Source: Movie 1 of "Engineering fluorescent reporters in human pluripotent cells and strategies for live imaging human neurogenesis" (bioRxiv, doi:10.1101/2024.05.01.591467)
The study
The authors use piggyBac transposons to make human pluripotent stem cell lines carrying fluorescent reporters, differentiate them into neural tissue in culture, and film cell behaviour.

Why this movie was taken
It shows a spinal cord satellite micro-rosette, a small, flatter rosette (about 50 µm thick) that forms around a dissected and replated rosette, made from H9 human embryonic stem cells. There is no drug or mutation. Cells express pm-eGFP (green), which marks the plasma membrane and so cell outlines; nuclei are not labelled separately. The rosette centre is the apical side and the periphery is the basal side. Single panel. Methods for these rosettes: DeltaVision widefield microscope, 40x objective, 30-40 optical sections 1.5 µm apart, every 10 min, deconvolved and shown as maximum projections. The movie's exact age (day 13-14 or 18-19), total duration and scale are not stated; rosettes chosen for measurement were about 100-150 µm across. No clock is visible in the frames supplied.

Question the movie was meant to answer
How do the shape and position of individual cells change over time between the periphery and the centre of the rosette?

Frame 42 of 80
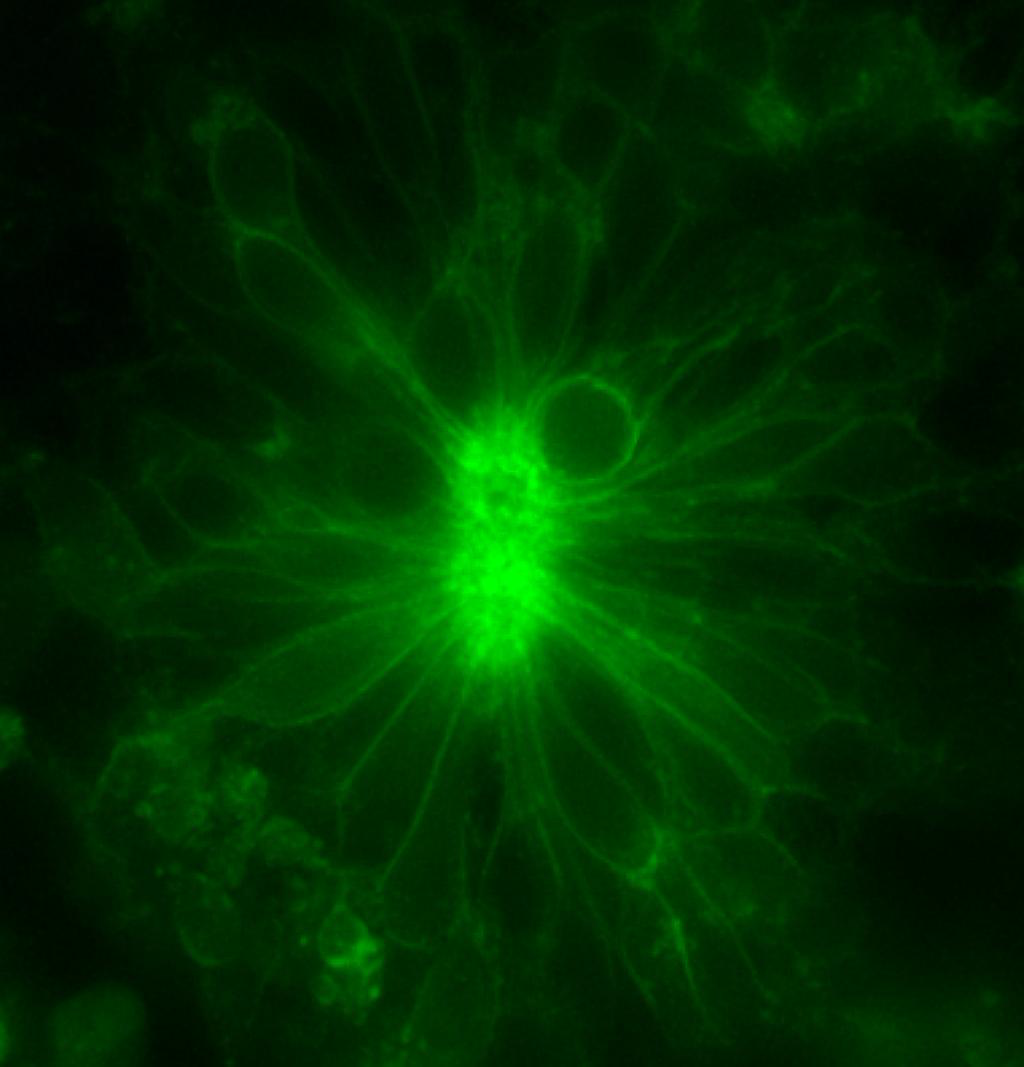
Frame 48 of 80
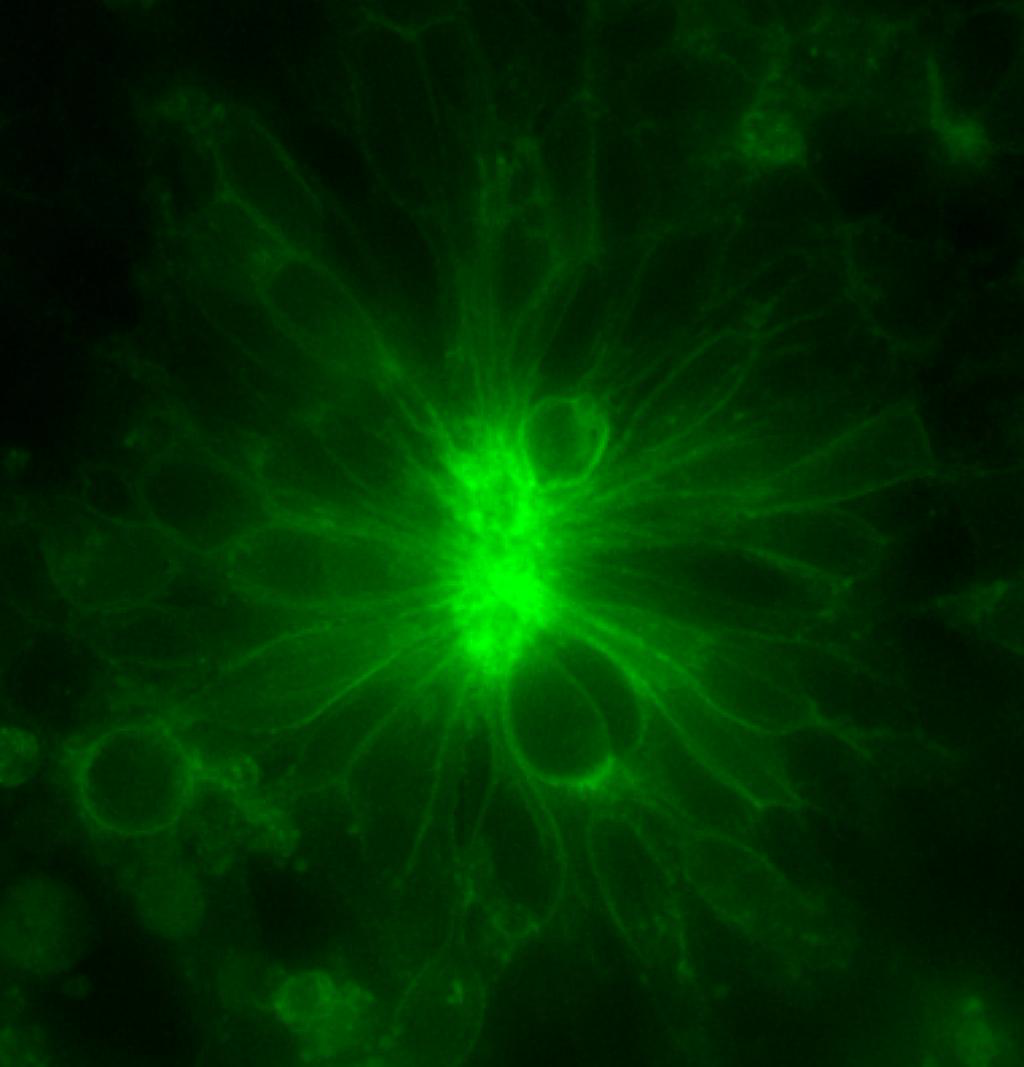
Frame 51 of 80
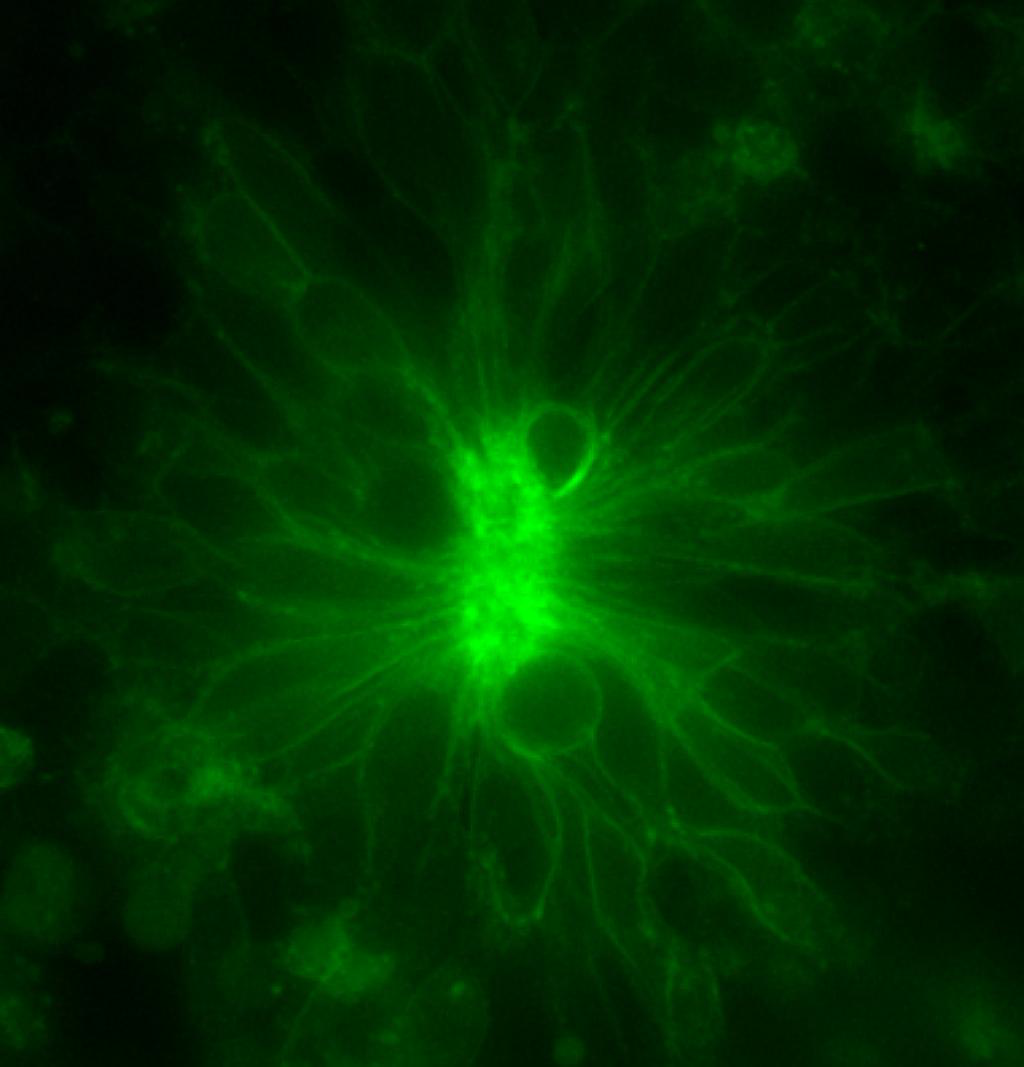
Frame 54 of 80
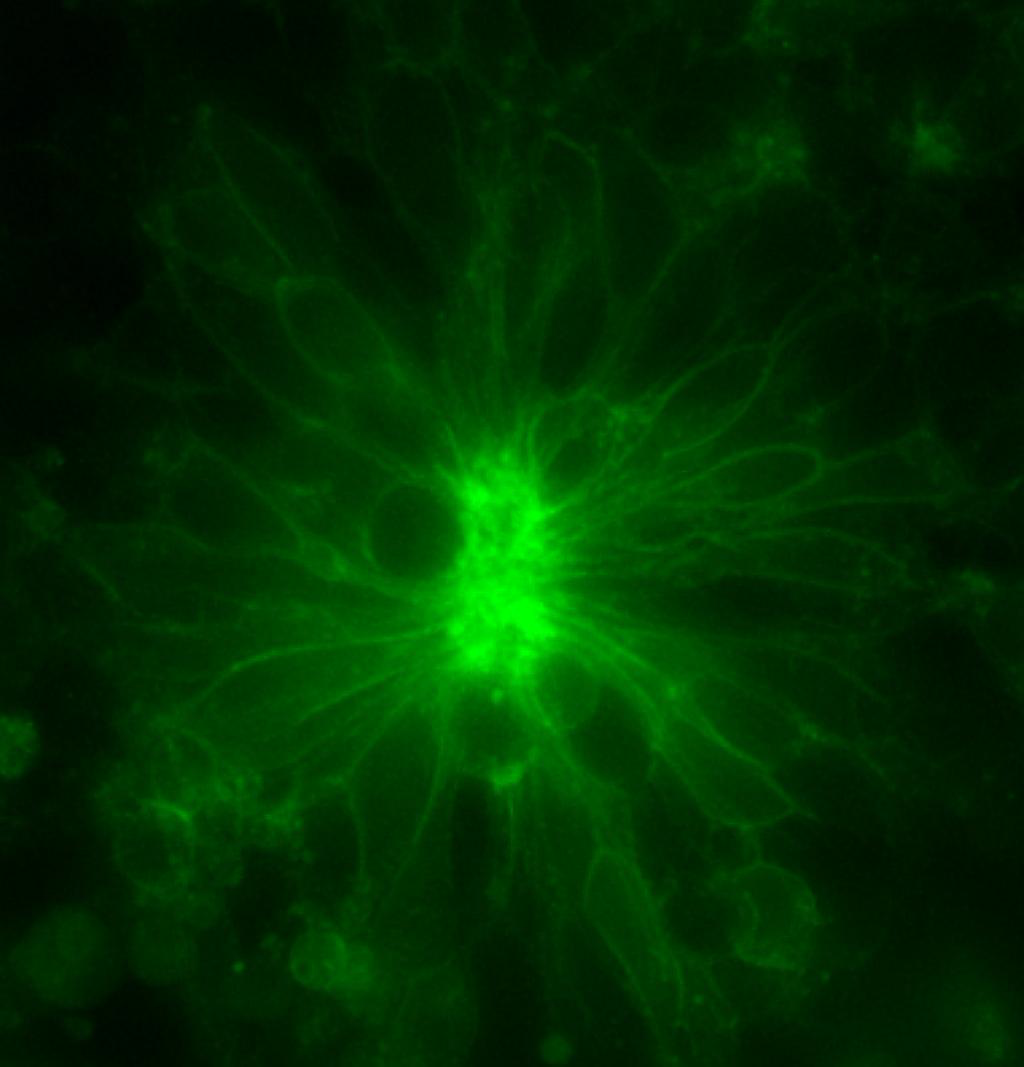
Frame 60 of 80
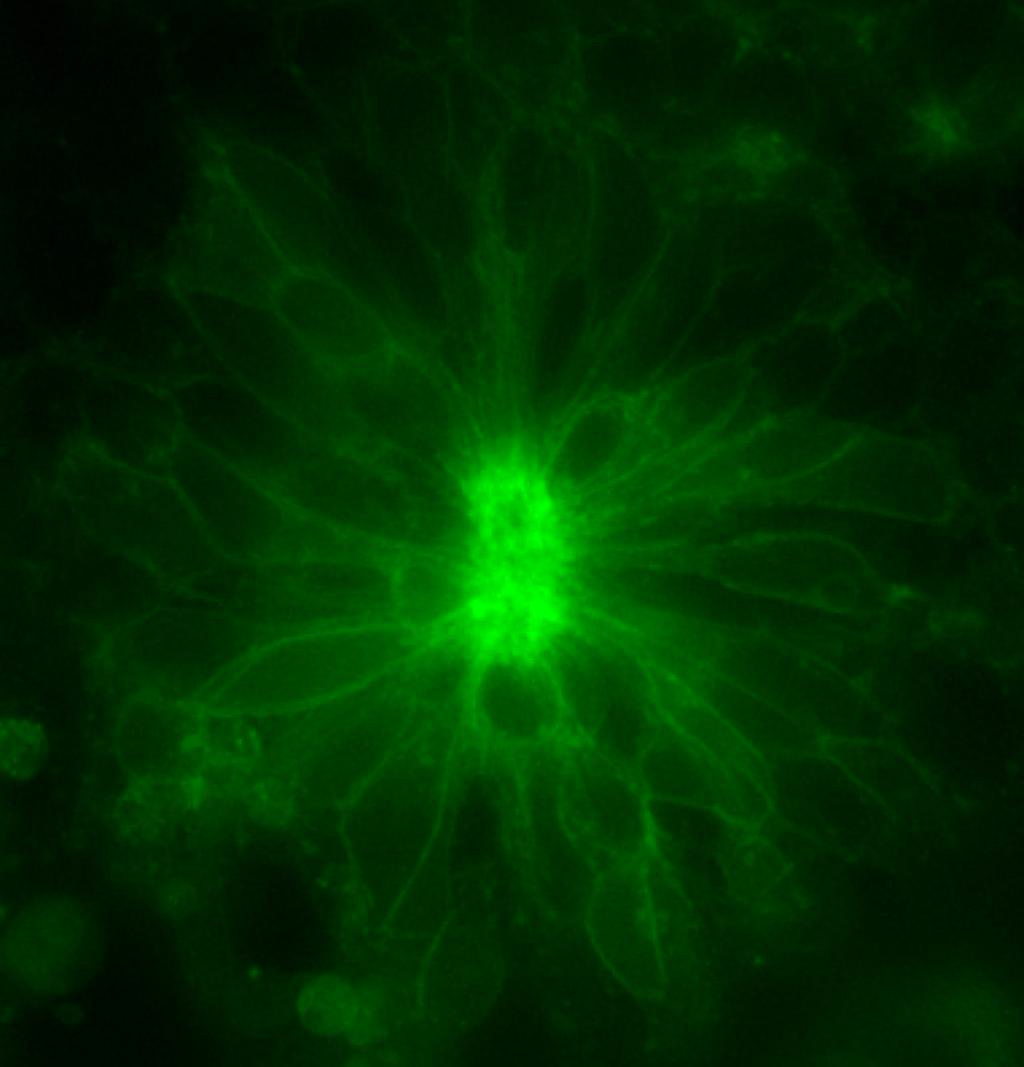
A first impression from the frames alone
A long rounding is followed by one small body that stays compact and has a very bright one-sided membrane patch. Seen: the third cell stays round for about seven frames (40-46), longer than the fourth (about 49-51) or sixth (about 68-71). At frames 48-52 a smaller round body with an intensely bright outer clump or crescent occupies its place, and it stays compact with clumped membrane to about frame 60. The first cell's daughters lose their roundness within about four frames. No sibling is resolved. Inference: mitotic delay or defective cytokinesis, a persistent midbody or sibling contact, or a daughter with unequal membrane share preparing to leave the apical surface.

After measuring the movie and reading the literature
Slow division leaves one brightly edged daughter
In one of six divisions followed in a human spinal-cord rosette, a progenitor stayed round for about 70 minutes and was then replaced by one smaller round body with a bright membrane patch that lasted about an hour; the film fits an ordinary division seen at an angle, but the sibling was never resolved.

What cannot be tested comes first: the depth stack at frames 46-56 and nuclear, midbody or junction markers are unavailable, and the sibling is not resolved in any frame from 47 to 52. The cause is therefore open.

The event itself is real, in 1 of 6 divisions. The third progenitor is absent at frame 39, round from 40 to 46 and smaller at 47; its diameter falls from 88-95 px to 73 and then about 62 px. A one-sided bright patch appears with the shrinkage: no pixels at or above 170 at frames 44-46, 114 at 47, a saturated maximum at 50, none from 53. No splice or focus jump explains it.

How unusual is it? Rounding lasts seven frames, against four to six in the other five cells scored by eye and about three to five in three Movie 2 divisions. It is the longest of nine, but by one ten-minute frame. The patch is also the brightest compared. Small size is not unusual, since a daughter of the fourth cell is 62-66 px. Compactness to frame 60 is insecure, because more than one outline appears at 53-56. If it is one body, it stays compact for about 14 frames, longer than the seven to nine of the fourth cell's daughters.

I favour a completed apical division tilted in depth, about 0.7. The patch could be the two daughters' shared interface seen obliquely, or folded membrane from the retracted basal process; I cannot choose. An interface brightens in the first cell as its daughters appear, and one Movie 2 pair shares a bright sheet. Against this, neither the fourth cell's daughters nor the fifth cell's furrow shows a bright interface, so it is seen in 1 of 3 main-movie divisions where the plane is visible. Basal clumps occur in the fourth cell's daughters, but are dimmer. Failed cytokinesis is unlikely because the body shrinks. A modest mitotic delay remains possible.

Fig. 2D of the source paper shows an ordinary division with both daughters; Fig. 3 counts division planes; Fig. 4E gives a shorter, 12-min cortical time from rounding to cytokinesis. None discusses this cell. The nearest paper, PMC5290330, reports process retraction in every human neuroepithelial mitosis, with widely varying apical times but faster process regrowth. What remains new is one bright patch in one cell, with no known cause.

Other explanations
1. Retracted basal process or membrane folds as the patch (about 0.4; compatible with an ordinary division). For: patch partly basal at 48-49 and 52; basal clumps in the fourth cell's daughters and Movie 2. Against: no pixel >=170 at 44-46; at 50-51 the crescent runs towards the core.
2. Mitotic delay (about 0.2; can coexist with division). For: longest of 9. Against: one frame beyond the fifth cell, 10-min sampling, no chromatin marker. Strong imaging light lengthens mitosis in RPE1 cells (PMC10620154), untested here.
3. Failed cytokinesis or persistent midbody (about 0.05). Against: the body shrinks; the patch is broad and gone by 53. No midbody marker.
4. Unequal division or a departing daughter (about 0.08). For: one small bright body, about 0.32 of mother volume. Against: a fourth-cell daughter is as small; the cell elongates beside the core at 57-62 and no detachment is seen.
5. Dying cell or a different cell moving in (about 0.1). For: more than one outline at 53-56. Against: no fragmentation, and position is continuous at 46-47.
6. Imaging artefact (about 0.02). Against: a check, and a localised signal over six frames.

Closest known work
Nearest: PMC5290330 (opened). Human forebrain neuroepithelial cells retract the basal process in 40/40 mitoses; apical arrival to cytokinesis averages 91 min (almost at once to 5.5 h; organoids 51 min, 20 min to 2 h); process retraction to cytokinesis averages 37 min; daughters are briefly round and regrow processes after a mean of 11.5 min (29.5 min in organoids). Same: apical rounding, process retraction, briefly round daughters. Differs: start point, tissue and label; its daughters respread faster than this body, and no bright patch is described in the passages read. Left as new: one unusually bright, six-frame patch on one daughter-sized body, cause unknown.
PMC5931692 (opened passages): mouse cortex; basal F-actin-rich region until cytokinesis; daughter nuclei leave the subapical space in 33 +/- 6 or 58 +/- 17 min. Differs in species and in actin rather than membrane.
PMC10620154 (opened passages): strong 488-nm light lengthens RPE1 mitosis; a possible cause of delay only.
PMC7142149 and PMC9603694 (abscission in neural progenitors): search result only, not opened.

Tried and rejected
Automatic rim tracing failed where cells abut the core (several first- and fifth-cell frames, and fourth-cell frames 48-49); those values were not used. The first patch measure masked out the patch because it touches the core, and the rim-ratio measure lost it at 50-51 and was unstable where the interior was bright; fixed boxes on raw pixels were used instead. On the rim ratio, some comparators (fourth cell's right daughter, 3-7) exceed the third cell (1.8-3.9), because their interior is bright; it does not support a uniquely bright rim. Flattened contrast did not resolve a sibling at 47-52. Movie 2 rim ratios were compressed by saturation. Searches for membrane reservoirs, prolonged mitosis and basal-process inheritance gave no closer match. The first draft called the interpretation unsupported and the finding already known; both were too strong, since the sibling is unseen and the cause untested.

